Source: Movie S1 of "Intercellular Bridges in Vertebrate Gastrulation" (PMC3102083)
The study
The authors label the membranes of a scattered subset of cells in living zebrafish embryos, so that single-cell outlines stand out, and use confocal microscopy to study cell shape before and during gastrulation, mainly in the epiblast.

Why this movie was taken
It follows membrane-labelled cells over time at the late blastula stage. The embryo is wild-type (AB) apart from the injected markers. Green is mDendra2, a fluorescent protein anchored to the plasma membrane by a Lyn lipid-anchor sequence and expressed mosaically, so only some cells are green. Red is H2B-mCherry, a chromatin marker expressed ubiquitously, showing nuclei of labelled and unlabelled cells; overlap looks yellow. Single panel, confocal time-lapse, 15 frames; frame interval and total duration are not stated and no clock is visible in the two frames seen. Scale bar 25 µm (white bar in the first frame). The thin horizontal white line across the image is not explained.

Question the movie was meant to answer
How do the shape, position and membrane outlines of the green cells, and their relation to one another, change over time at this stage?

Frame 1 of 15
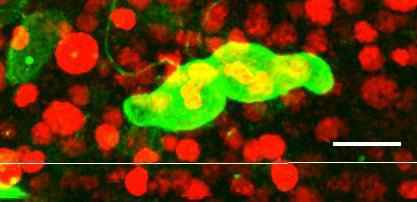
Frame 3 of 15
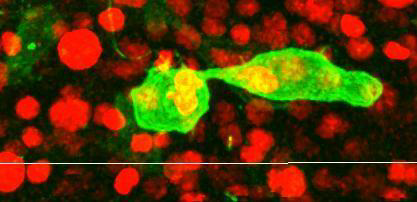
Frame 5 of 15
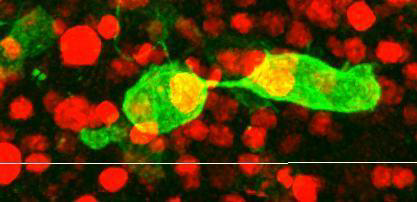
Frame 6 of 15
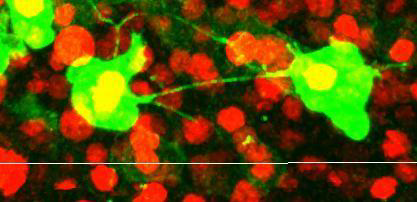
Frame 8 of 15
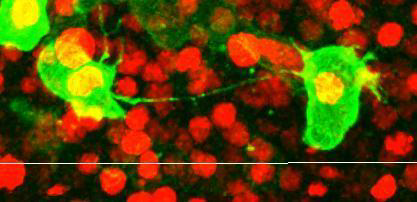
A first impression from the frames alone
A broad cell contact becomes a membrane thread about 90 µm long that persists while both cells crawl and change shape. Frames show a broad contact (1), a neck (2-3), a short strand (4-5) and then a thread that lengthens to roughly 90 µm (6-15) and is still present at the end. Around it the cells bleb, branch, translocate and gain unlabelled neighbours. Cytokinetic bridges are normally cut near the site of division. The lobed, re-rounding H2B-mCherry nuclei in frames 1-5 make delayed abscission between motile sisters the best inference, giving a lineage-based long-range link in a tissue whose cells are mixing. Division itself was not filmed, and the jump before frame 6 weakens the tracking.

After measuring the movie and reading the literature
Dividing fish cells stay tied by membrane thread
In one filmed pair of early zebrafish cells, most likely newly divided sisters, the cells move apart yet stay joined by a thin membrane thread that reaches roughly 77–90 µm, which is what the source paper itself reports.

What cannot be tested comes first. This movie does not show the division, has no midbody marker, and gives only a projection. So for this one pair, sister identity and membrane continuity are inferred.

What is seen: in 1 of 1 bright pair, the cells are one green object in frames 1-3 and two joined by a strand from frame 4. The strand measures 8 µm in frame 4, 12 in frame 5, 56 in frame 6, and 88-90 in frames 13-15. The 90 µm is the end length, not the length throughout. The paper's figure of the same sequence carries a 20 µm bar that does not agree with the movie's 25 µm bar; by it the end length would be about 77 µm. In 9 of 9 profiled frames the line stands well above its flanks.

What speaks against a clean reading: frames 5 and 6 are about four time steps apart by nuclear correlation, with a brightness jump, so the growth from 12 to 56 µm was not filmed. The right end passes a dim cell in frames 7-12, and contrast there is weak, 10 grey levels in frame 12, with short gaps, worst in frame 13. The frame 7 trace stops 12 µm short of the bright cell. In frame 15 that end is clear. The routed null control failed. The nuclei are lobed and round up, but red saturates, so this is weak support.

The other movies: long threads appear in 5 of 5, but none repeats the whole sequence. One shows a division leaving a tethered pair. One thread lasts 77 minutes. In one movie threads break.

The paper is titled 'Intercellular Bridges in Vertebrate Gastrulation'. It states that daughters of a dividing cell keep a membrane tether that lengthens as they part and neighbours intercalate, citing this movie and Fig 2A-A'''. It calls it a persistent mid-body, reports a mean of 215 µm, shows a bridge in an uninjected embryo, and shows protein passing along bridges, the first reader's proposed check. A review restates it; other zebrafish tissues keep cytokinetic bridges too.

Left over are the time gap, the bar conflict and a side branch near the left cell, perhaps a crossing filopodium. Delayed abscission stands at about 0.88 for this pair. The finding is real, rightly read, and already the authors' headline, so its interest as a discovery is low.

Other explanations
1. Adhesion tether or retraction fibre between touching non-sisters: about 0.06. For: division off film. Against: paired lobed nuclei, S4, and the authors' statement. 
2. Filopodium, cytoneme or nanotube grown between the cells during the 5→6 gap: about 0.03. For: the elongation is unfilmed and both cells bear protrusions. Against: a strand already joins them in frames 4-5. 
3. Two overlapping processes, or a thread ending on the dim cell: about 0.03 as the whole explanation; more likely, about 0.15, as a local flaw in frames 7-12, which can coexist with the main one. For: dim outline and weak right-end contrast. Against: in frame 15 the last 15 µm is the clearest (contrast 69, no gaps). 
4. Artefact: the jump at frame 6 is a display or acquisition change, but the thread is not; it bends with the tissue over ten frames, and the paper shows a bridge in an uninjected DIC embryo.

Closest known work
Nearest: PMC3102083 (opened, the source): same movie, finding and mechanism, plus transfer and length statistics. Nothing biological is left as new; what remains is three technical notes (time gap, side branch, scale-bar conflict). 
PMC6997949 (opened at passages): 2020 review restating the finding. 
PMC8034978 (opened at passages): zebrafish EVL cytokinetic bridges cut after about 26 min in wild type, about 50 min in rab25b mutants; same structure, superficial epithelium. 
PMC7062744 (opened at passages): Kupffer's vesicle cells joined by cytokinetic bridges; other tissue and role. 
PMC8024337 (opened at passages): long branched Vangl2 cytonemes in zebrafish; similar look, grown as protrusions, not from division.

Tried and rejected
Null routes with the thread masked: failed as a control. They scored 0.63-0.93 (means) against 0.95-1.00 for the thread, and often had higher median signal, because the router seeks any bright edge; replaced by perpendicular profiles. First frame 7 length (78 µm): false loop, retraced to at least 49 µm. Nuclear areas as proof of division: not used, red saturates and nuclei merge. Rate in µm/min: not given, no clock. Global drift as the cause of lengthening: rejected, whole-field shifts are at most 6 px per step and the cells separate from each other.

